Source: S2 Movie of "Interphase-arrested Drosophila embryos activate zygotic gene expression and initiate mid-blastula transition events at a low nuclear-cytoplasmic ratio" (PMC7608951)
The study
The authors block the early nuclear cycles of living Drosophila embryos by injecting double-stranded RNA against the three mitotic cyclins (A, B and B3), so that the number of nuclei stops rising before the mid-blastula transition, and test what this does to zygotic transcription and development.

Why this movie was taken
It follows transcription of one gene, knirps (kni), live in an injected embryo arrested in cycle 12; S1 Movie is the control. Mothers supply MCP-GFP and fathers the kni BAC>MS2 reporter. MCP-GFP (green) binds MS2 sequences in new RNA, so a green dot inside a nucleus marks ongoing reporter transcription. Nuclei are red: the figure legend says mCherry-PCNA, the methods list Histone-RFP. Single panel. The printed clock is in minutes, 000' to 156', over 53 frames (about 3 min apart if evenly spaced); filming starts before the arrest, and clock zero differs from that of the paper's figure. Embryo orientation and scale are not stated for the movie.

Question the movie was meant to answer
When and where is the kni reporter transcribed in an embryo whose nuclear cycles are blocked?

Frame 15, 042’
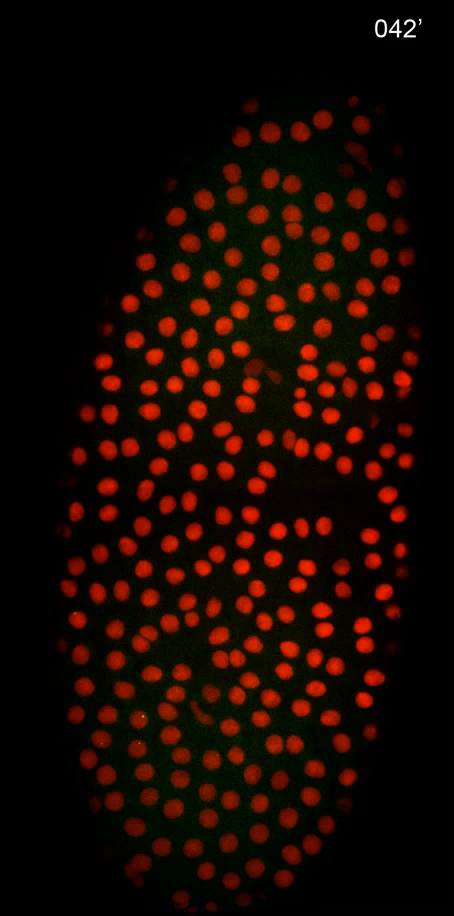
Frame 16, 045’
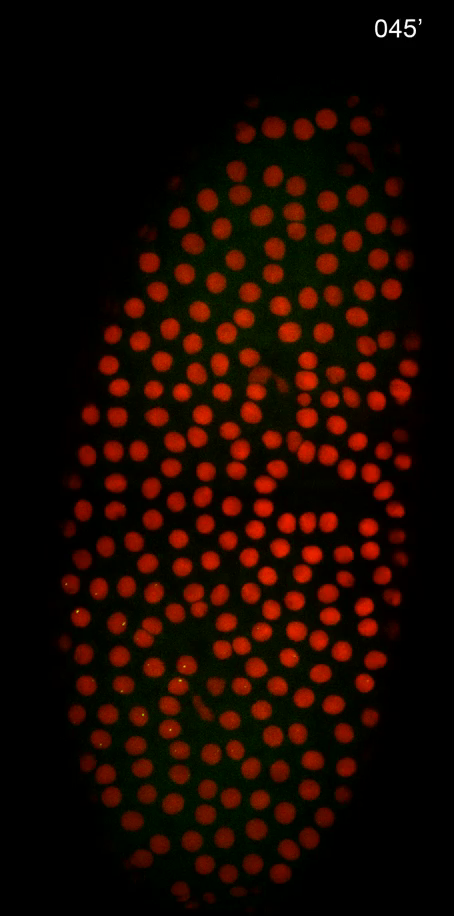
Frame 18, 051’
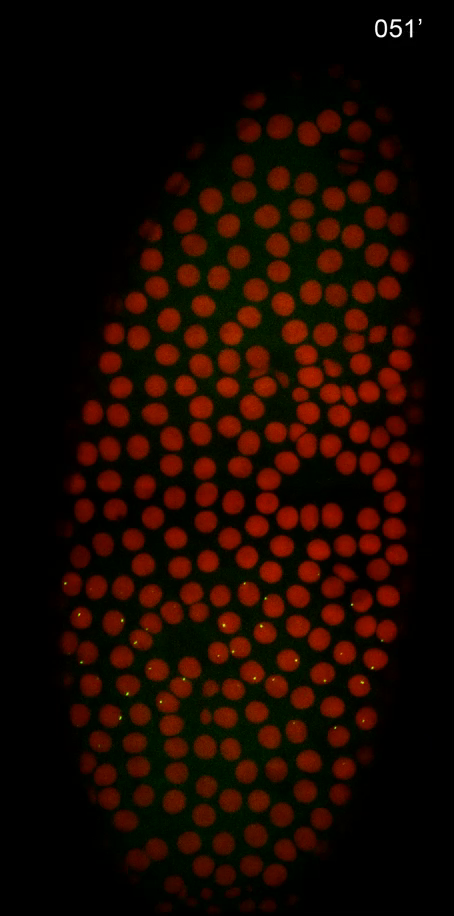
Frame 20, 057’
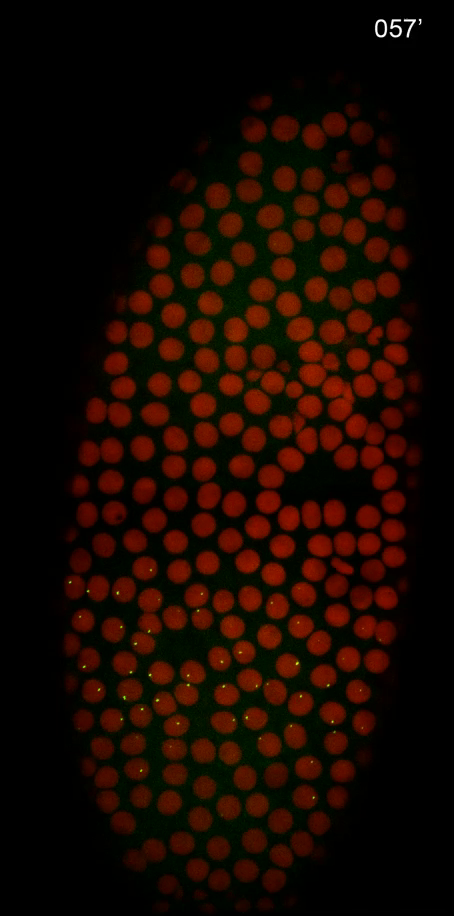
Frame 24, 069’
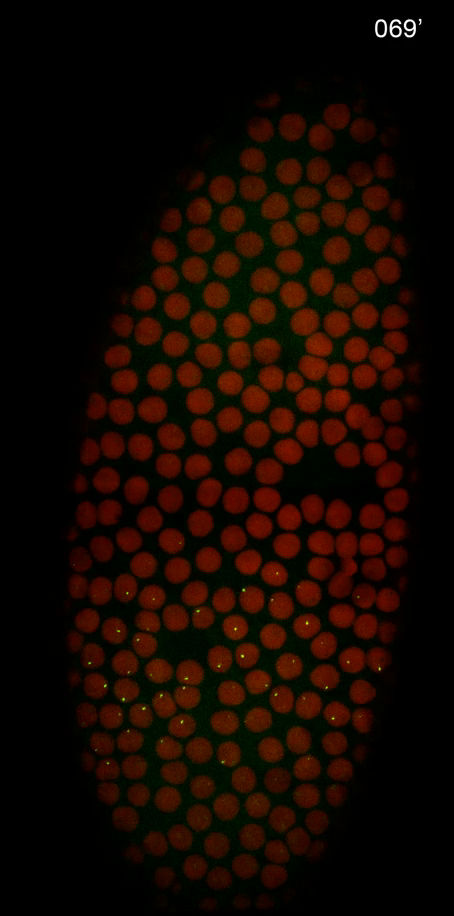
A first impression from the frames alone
Late nuclear loss occurs where the delayed mitosis left faulty daughters. At 042' to 051', faint, elongated or bridged nuclei cluster in the centre of the far half and near the centre of the kni band. Both places later become nucleus-poor clearings (about 102' to 120'). They close partly as neighbours crowd in, then empty again at about 147' to 156'. The notes treat early fallout and late clearing as separate events. The overlap suggests one chain: failed segregation leaves a hole in the nuclear array, and this weak cortex later collapses. If so, the late clearings are scars of the cyclin-depleted mitosis and not a furrow. The match is by eye, and the late patches extend beyond the original sites.

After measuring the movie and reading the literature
Early nuclear loss only loosely matches late clearings
In one fly embryo whose nuclear divisions were blocked, badly divided nuclei sank from the surface early on, and bare patches opened about 100 minutes later, some but not all near those places, after the surface there had filled in again, so a causal link is not shown.

The deciding tests, blind fault scoring in several embryos, full lineages and a depth view, cannot be made from this single movie. What follows is one embryo.

The reader proposed that failed segregation in the delayed mitosis leaves holes, and that those weak places collapse two hours later. The early part is real. Faint, stretched and bridged daughters are visible at 039'-060' and leave the surface by about 066'. This is nuclear fallout, known in fly embryos. But two later gaps match spaces already among the largest in interphase 11, and a fragmented nucleus lay near the right-hand cluster before the mitosis, so that mitosis cannot be the sole origin.

Clearings at about 096'-120' lie near early sites and mostly close by 126'. The late emptying is then a second event. Material of the future voids carries normal signal until about 129' and loses it together in both halves, to about a fifth by 153'.

Does the early damage mark the late patches? Evidence is split. For: 8 of 11 hand-listed sites end at a late void where 32-40% is expected (p 0.006-0.029), and 7 of 20 tracked nuclei near a site end in a void against 12 of 85 elsewhere (p 0.048). I listed the sites after seeing the voids. Against: without the gaps already present in cycle 11 it is 6 of 9 (p 0.031-0.084), and without the right cluster too 4 of 6 (p 0.09-0.15). Automatic faults, few and imperfect, show nothing. Early gaps do not predict voids at any of 11 stages to 135', while the measure does see them at 141'. Three of seven patches have almost no early site nearby; the largest has 16% of its area near one once the older gap is removed.

Before emptying, at 099'-129', 68 of 78 flank nuclei moved inward, and a posterior central strip packed and dimmed. The paper offers two late processes: cortical disarray under cyclin RNAi without Frs, apparently the treatment here, and a rudimentary ventral furrow. Against a simple furrow, inward movement stopped once emptying began (44 of 164 counted steps inward). Embryo face is not given, so I cannot choose, and 'not a furrow' remains untested.

The control shows no such hole. Other arrested embryos show late gaps. Failed mitoses leading to blastoderm holes are published for heat-stressed embryos. What remains is a possible bias of late opening by older damage, unproven.

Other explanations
A. Reader's chain, failed segregation weakens the cortex, which later collapses (about 25%). For: 8 of 11 sites, 7/20 against 12/85 nuclei. Against: unblinded list, p weakens to 0.07-0.15 without places already abnormal in cycle 11, automatic faults and gap field null, refilling, 3 of 7 patches with no early fault.
B. Weak spots older than mitosis 11, for instance injection damage (about 12%). For: two gaps and a damaged nucleus already in cycle 11; dsRNA injected three times lengthwise for the histone stocks. Against: injection sites not visible.
C. Within the best reading I cannot divide furrow from disarray. Furrow: inward movement and packing, Fig 2E. Disarray: irregular patches, movement stopping, Fig 1C.
D. Focus, bleaching or tracking artefact (about 3%): neighbours stay bright while the patches dim.

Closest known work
PMC7608951 (source, opened): late cortical disarray and rudimentary furrow in the same kind of embryo; fallout and its relation to late gaps not found.
PMC13197460 (opened, keyword passages and one long section) is nearest: at 29 C failed mitoses expel paired daughters, leaving gaps and 'blastoderm holes' by cellularization, proposed to cause gastrulation defects. Same: failed division, nuclear loss, hole, later consequence. Differs: heat, not cyclin loss; here the surface refills and then reopens.
PMC9507124 (opened, keyword passages): fallout of defective daughters in cycles 10-14 in Wolbachia-affected embryos; no late clearings in those passages.
PMC10153138 (abstract only): Bitesize loss, fallout before cellularization.
Left as new: only whether old fallout sites bias late reopening after refilling, in one embryo and unproven.

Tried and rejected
My first version said the link was 'not supported'; a further run split the hand list, counted nuclei and patches, and made that too strong, so it is now 'cannot tell'. First segmentation doubled nuclei and was discarded. Automatic fault detection is null but weak (misses the right cluster, double-counts two places). Gap field null to 135', with a working positive case at 141'; it measures emptiness, not faults, and cycle 11 was compared in fixed coordinates. Midline closeness is a weak predictor. Full lineages to 156' are not achievable at 3-min sampling.

